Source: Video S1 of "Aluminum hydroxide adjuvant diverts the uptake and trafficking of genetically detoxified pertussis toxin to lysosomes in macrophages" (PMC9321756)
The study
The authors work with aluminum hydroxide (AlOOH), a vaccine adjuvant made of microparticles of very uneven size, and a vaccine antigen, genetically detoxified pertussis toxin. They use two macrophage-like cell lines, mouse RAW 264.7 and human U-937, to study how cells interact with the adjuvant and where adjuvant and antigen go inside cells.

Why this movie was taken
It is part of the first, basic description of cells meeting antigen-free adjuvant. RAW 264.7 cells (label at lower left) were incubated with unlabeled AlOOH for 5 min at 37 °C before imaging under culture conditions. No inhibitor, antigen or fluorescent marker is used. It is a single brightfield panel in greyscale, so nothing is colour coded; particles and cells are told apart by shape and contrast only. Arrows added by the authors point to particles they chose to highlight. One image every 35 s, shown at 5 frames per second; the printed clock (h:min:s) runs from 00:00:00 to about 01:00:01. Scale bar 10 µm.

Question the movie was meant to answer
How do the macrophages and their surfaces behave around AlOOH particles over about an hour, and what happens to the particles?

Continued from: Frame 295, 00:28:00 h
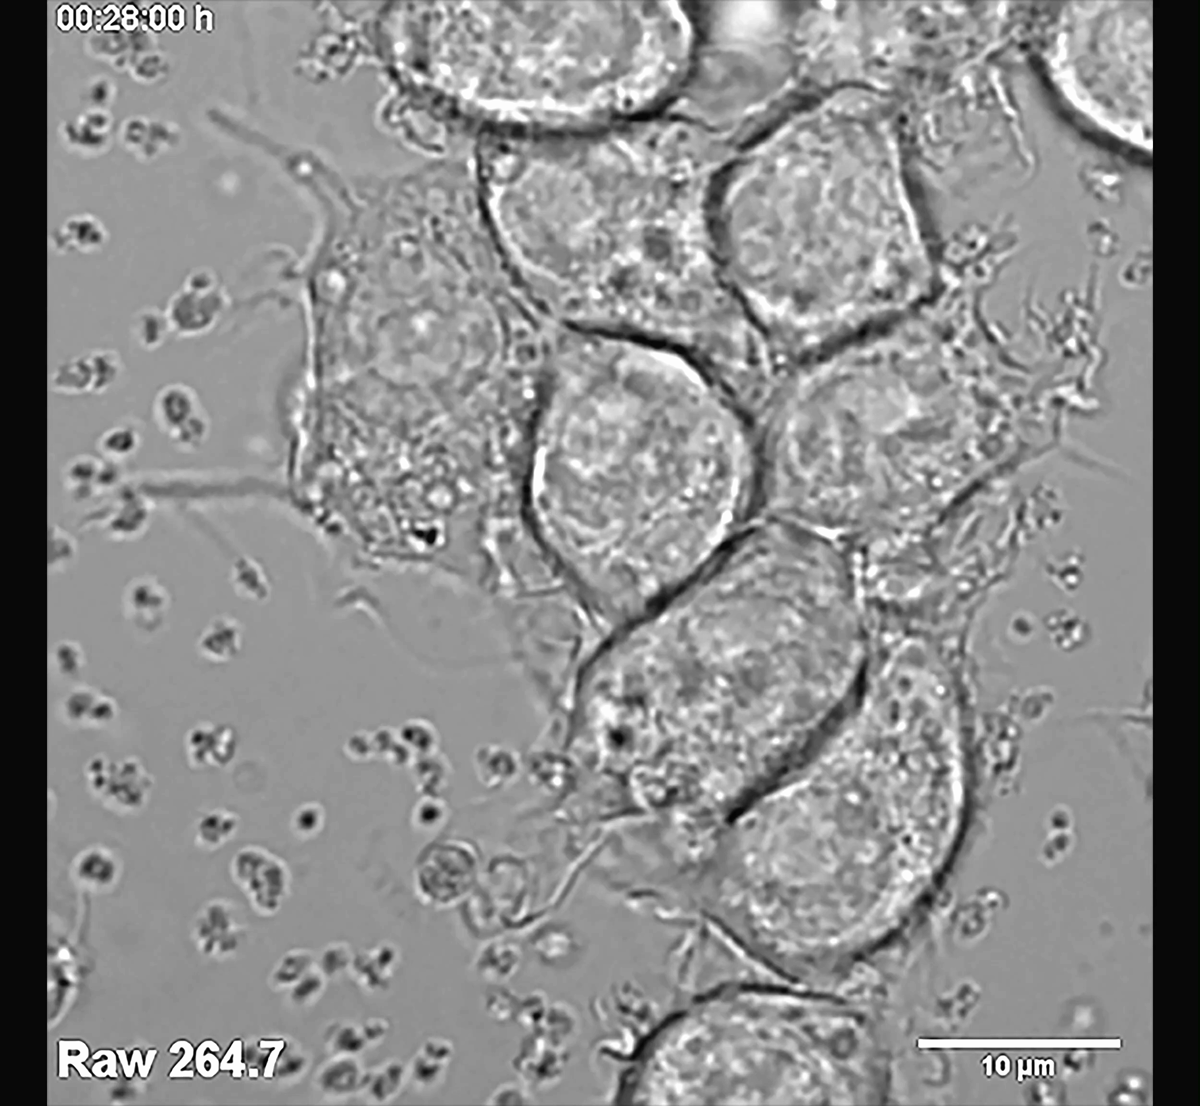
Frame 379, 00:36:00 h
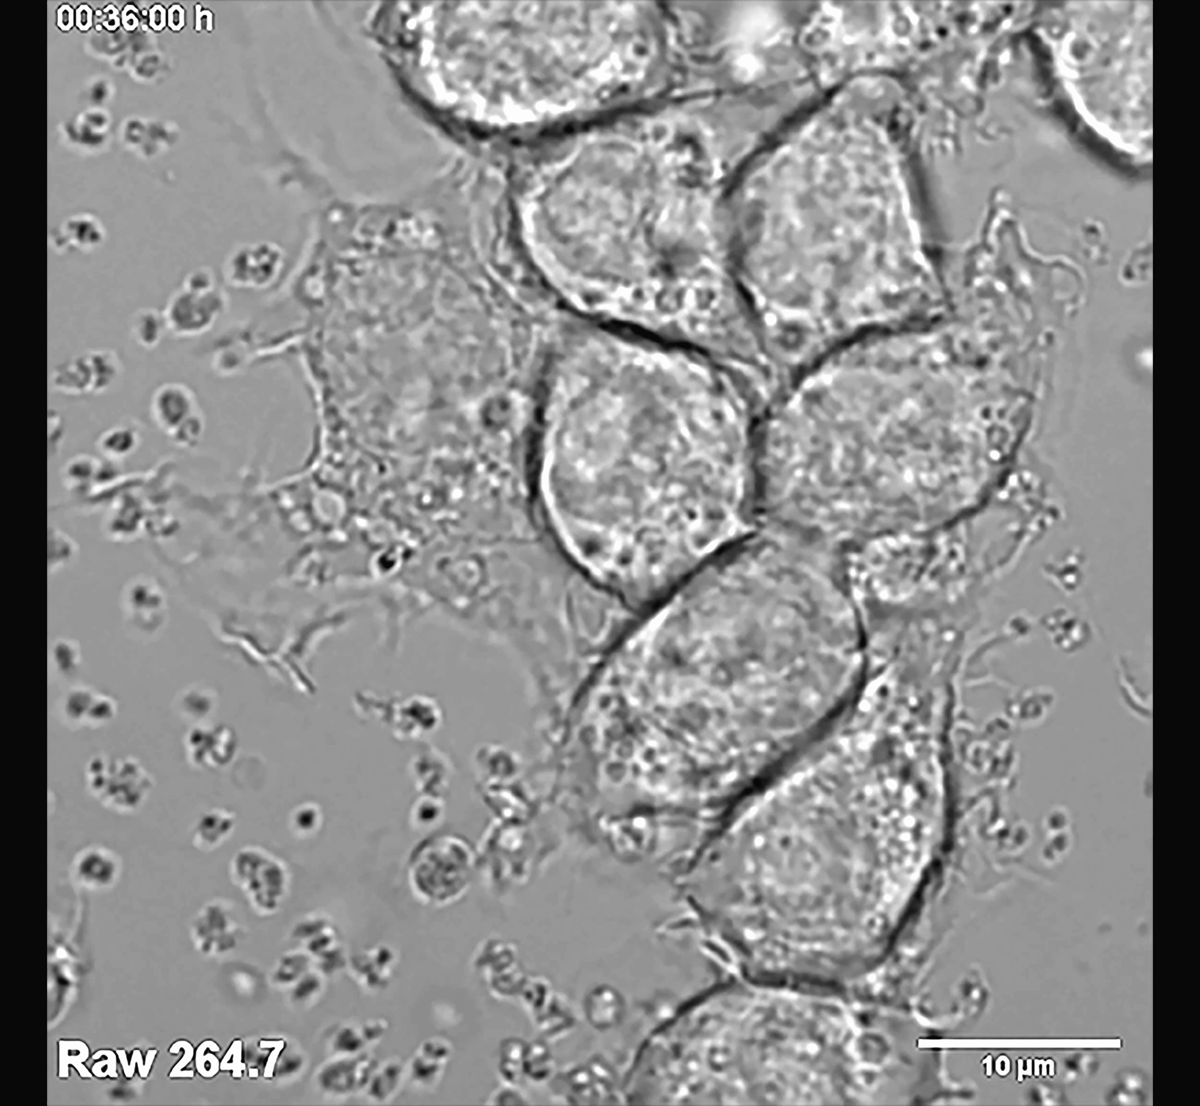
The leftmost macrophage visibly hauls a particle in, the clearest retrieval so far. At 00:29:43 a long process grips an AlOOH particle of about 1.5 µm that had been stationary; a ruffle gathers around it by 00:30:52, and by 00:32:35 it has travelled about 6 µm to the cell margin. Retraction of an actin-based process would move it this way. A thin ruffle-edged lamella then spreads past it, and at 00:36:00 the particle lies within the cell outline, though covering without closure is still possible.

Where that ruffle collapsed, a pale, round vacuole of about 2 µm appears at 00:30:52–00:31:26. It moves about 4 µm inward by 00:33:09 and persists, as expected of a macropinosome formed by ruffle closure; no AlOOH is resolved inside. The cell's dense body still lingers near the lower margin.

On the opposite edge, the gripped aggregate is drawn about 2 µm inward from 00:28:35 and is no longer distinct by 00:31:26. A round compartment stands inside that cell from 00:30:52, possibly related, but the link is not seen.

The lower cell's looping process withdraws by 00:30:17, yet the 3 µm body stays outside and still ringed, so my suggested closing fold was probably wrong. Later ruffles touch it again without taking it.

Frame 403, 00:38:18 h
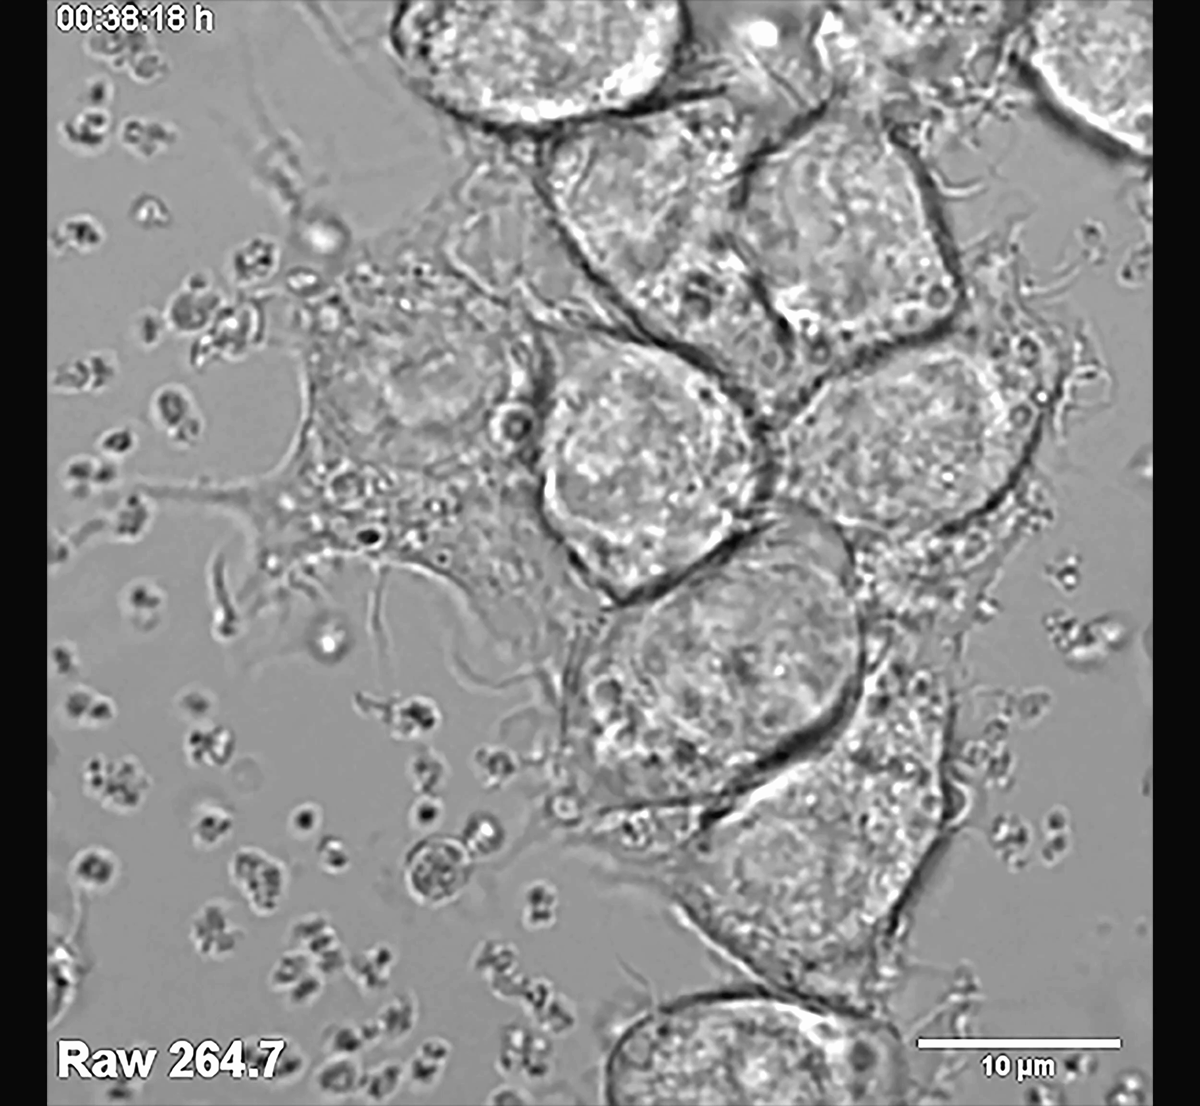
The leftmost macrophage is withdrawing the sheet it had just spread, which gives a partial test of uptake. Its free edge pulls back into taut, concave arcs, leaving thin strands that are probably retraction fibres and one straight process still reaching the far aggregates. Contractile actomyosin pulling between adhesion sites would produce this shape. The hauled-in particle does not return to the substrate where it began: a ringed grain lies at the retreating edge at 00:37:43, and by 00:38:18 only granules and threads remain there. It therefore stayed with the cell or its membrane, but whether it was enclosed is unresolved. The far aggregates stay outside and unmoved. The dense body shifts about 1 µm with the retreating margin, so it may simply be carried along.

A dark-ringed sphere of about 2 µm sharpens inside the same cell, beside its neighbour in the cluster; it is a plausible phagosome or macropinosome, but its entry was not seen.

A lower cell meanwhile extends a pointed sheet toward the 3 µm body without moving it. In the upper cluster, one cell's dark inclusions gather near the border with its neighbour; they could be AlOOH-containing compartments or native organelles, since their entry was not seen.

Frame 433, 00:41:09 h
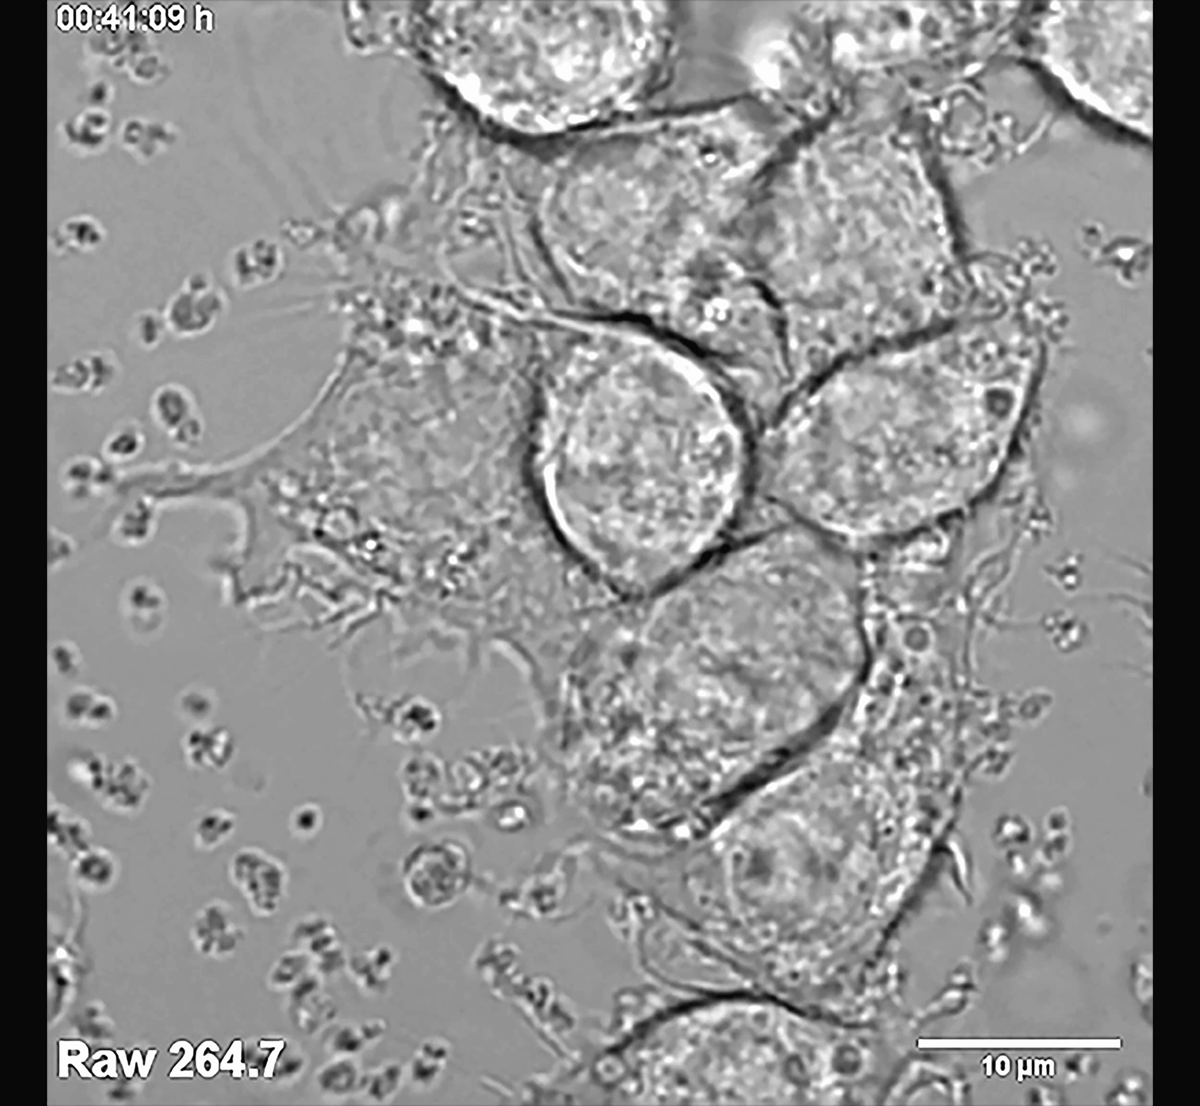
The leftmost macrophage re-spreads almost as soon as it has withdrawn. Between about 00:38:52 and 00:40:35 it fills the gap beneath its straight process with a fresh lamella, and by 00:41:09 this edge has crumpled into ruffles while the process stays stretched to the far, unmoved aggregates. Actin protrusion and contraction are probably alternating here over one to two minutes.

At the same cell's upper corner, a folded, granular mass among the neighbouring aggregates slides back about 4 µm and merges with the cell by 00:40:01, leaving thin strands across the site. It lies where a process had just folded, and the three aggregates beside it stay put, so it is probably mostly retracting membrane; any carried grains cannot be separated from it.

On the opposite edge the sheet has largely retracted and granular clumps stand at the margin, probably including the remnant left outside earlier. That cell's round compartment of 1–2 µm is sharp again at 00:40:35, resembling those seen there since 00:30:52, which fits lasting macropinosomes or phagosomes; their contents are unclear. The dark-ringed sphere in the leftmost cell fades from about 00:39:26. The 3 µm body remains untaken.

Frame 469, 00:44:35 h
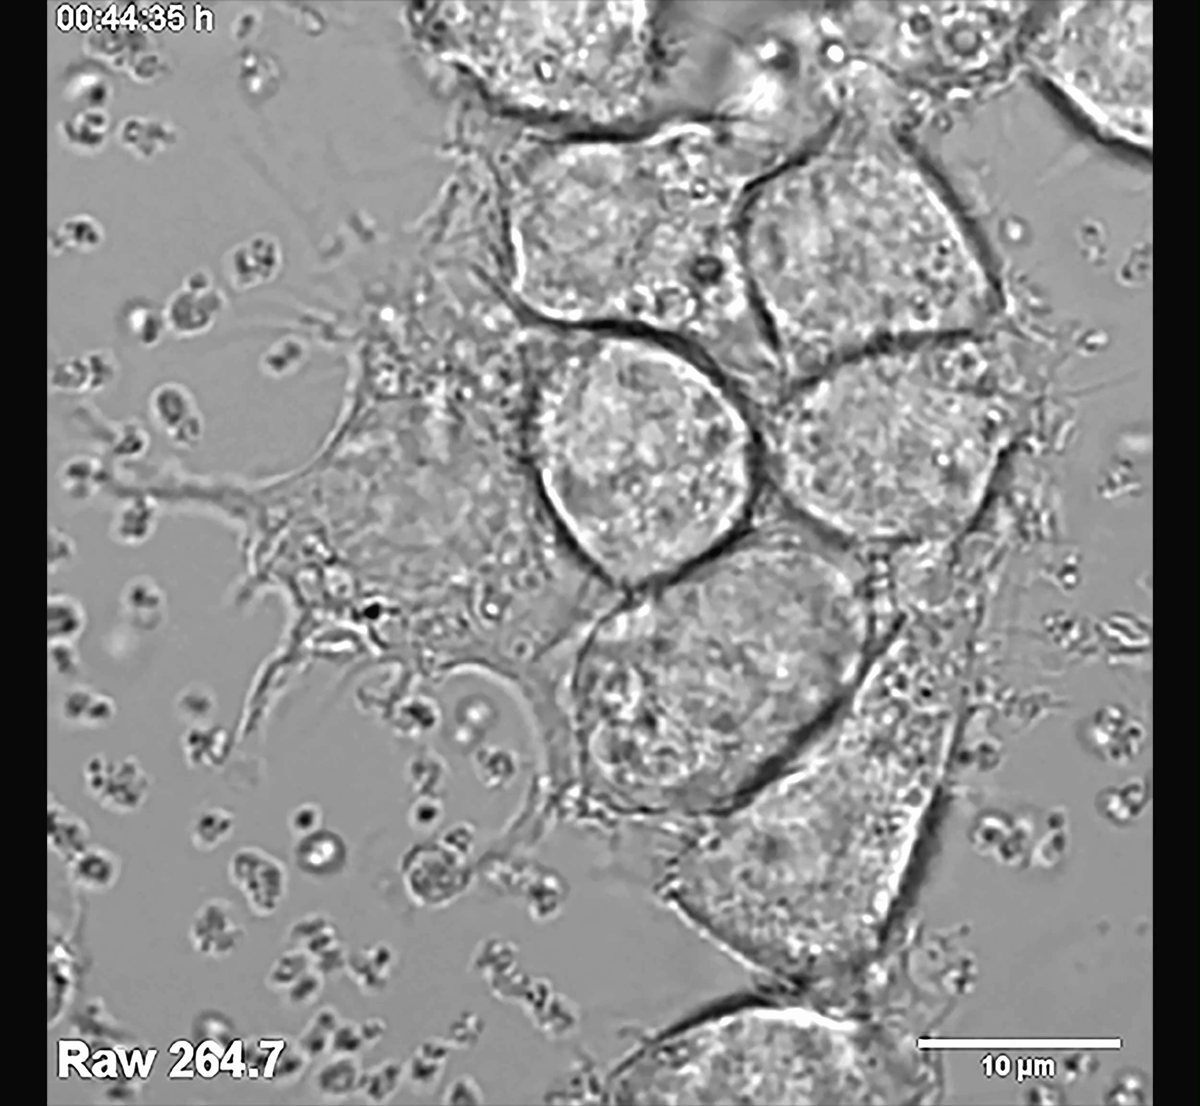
The macrophages switch from spreading to contracting, and the round compartments inside them become clearer. The leftmost cell pulls its crumpled lamella into concave arcs, then draws out a narrow process that reaches another aggregate by 00:44:35. Its dense body drifts steadily, more than 3 µm, toward the lower margin, again opposite to the inward transport expected of a phagosome. On the opposite edge, a cell rounds up and leaves thin strands, probably retraction fibres.

In the upper cluster, the cell with dark inclusions now shows several ringed compartments and, by 00:44:35, a distinct dark round body of roughly 1–1.5 µm. These may be macropinosomes and AlOOH-laden phagosomes maturing together, but focus may sharpen them and their entry was not seen.

Between the leftmost and lower cells, a loose cluster that had come into view at 00:41:09 is gone by 00:41:43, before any fold reaches it, so it drifted away rather than being captured. The particles fixed there remain. A curved fold then sweeps past them toward the 3 µm body, without visibly taking any, while rounded granules gather inside the adjoining lower cell.

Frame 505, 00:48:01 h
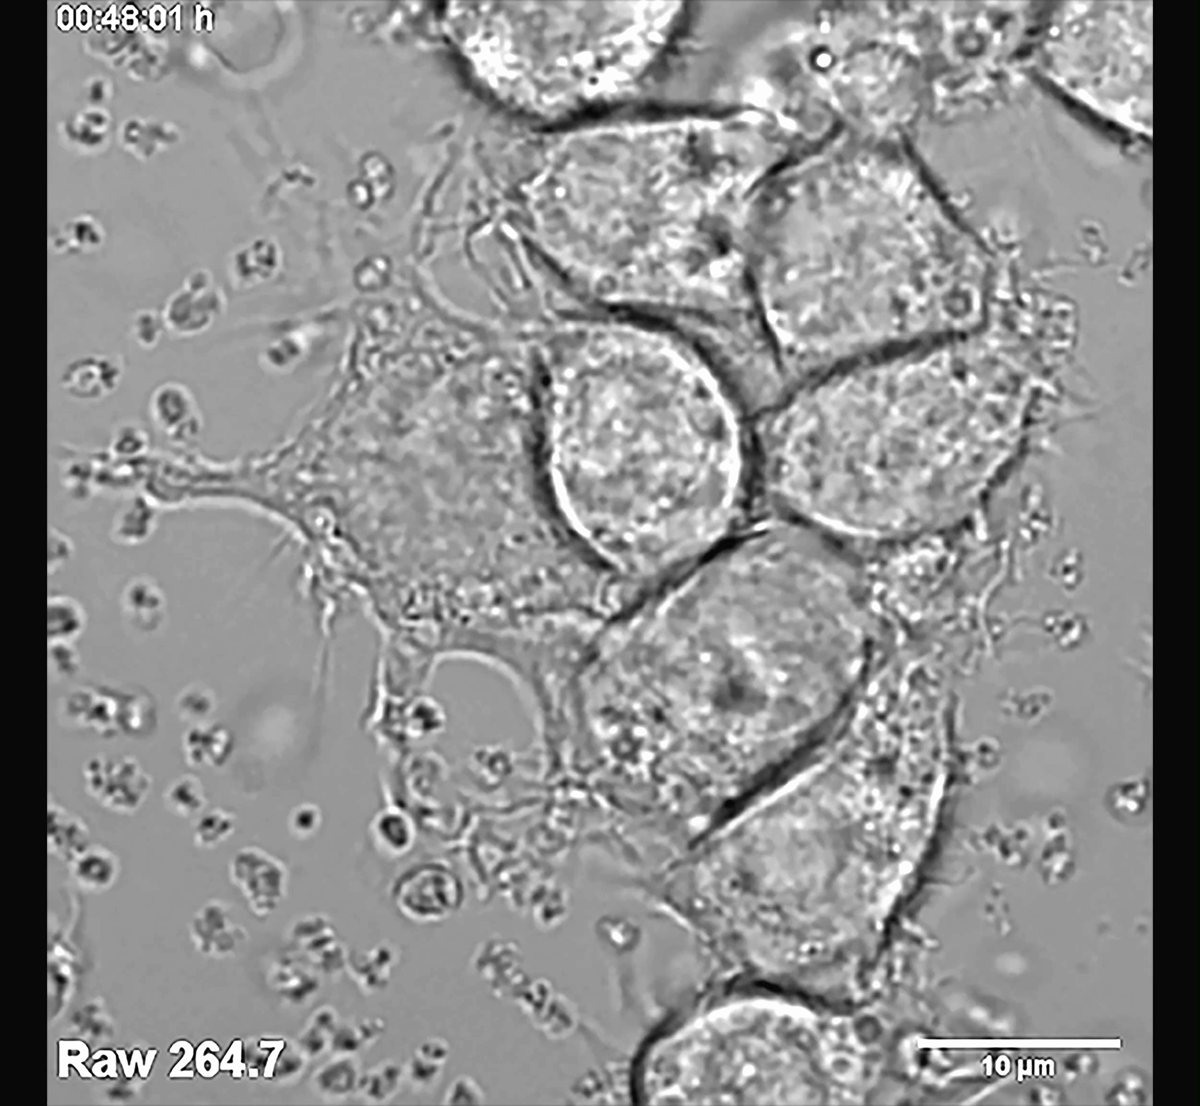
The leftmost macrophage redirects its protrusion along the lower margin. It withdraws the narrow process that had just reached an aggregate, and from about 00:46:18 a different strand runs down past a small particle to a dark oval one, which had settled near the 3 µm body only at 00:45:09. By 00:48:01 that tether is taut beside a concave edge, probably a protrusion now under tension, but it has not drawn the particle in. The long process toward the far aggregates thickens and still ends among them. The dense body, marginal until 00:47:26, is no longer distinct; it may have moved or left focus, so its fate stays open.

The lower cell's border throws looping folds over neighbouring particles from about 00:46:52. As they touch the 3 µm body it tilts or turns and shifts just under 1 µm, so the cell does exert force on it, yet it stays outside. Small fixed particles remain visible among the folds.

In the upper cell, ringed compartments rearrange within a minute, and the sharp dark body becomes a diffuse patch. Vesicle movement or fusion is possible, but focus drift could contribute.

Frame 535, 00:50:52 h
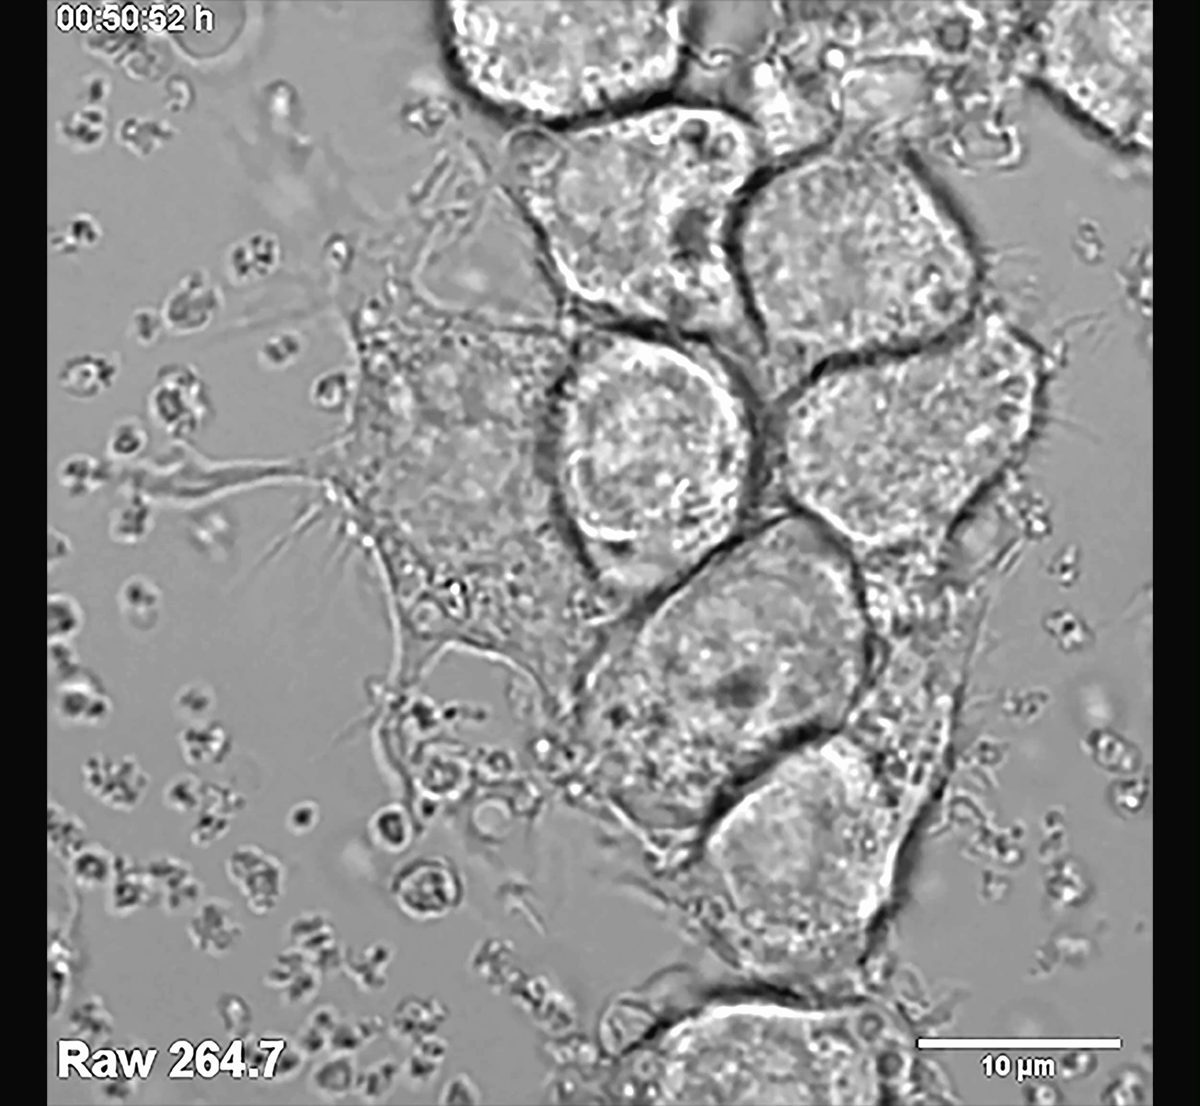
The macrophages tighten their edges, and one withdrawal shows what their folds did and did not remove. Between the leftmost and lower cells, folds spread over the particle field to the 3 µm body around 00:49:09, then draw back. At least two small particles reappear in their old places by 00:50:52, so there the membrane had only covered them. A grain of about 1.5 µm just beyond the 3 µm body is gone from 00:49:09 and does not return. Retracting membrane may have hauled that one in, but closure is not resolved. A pale round compartment of about 2 µm remains at the fold and could be a macropinosome or a curled loop.

Selectivity persists: the 3 µm body and the tethered dark oval have not moved since 00:48:01, so they may be too firmly held. The leftmost cell's long process thins under probable contractile tension, and fine retraction fibres fan beside it.

That cell's dense body, which I had lost, seems visible again about 2 µm inside the lower margin, still not near the nucleus. In the upper cell, the dark patch and ringed compartments persist, so they were not just a passing focus effect.

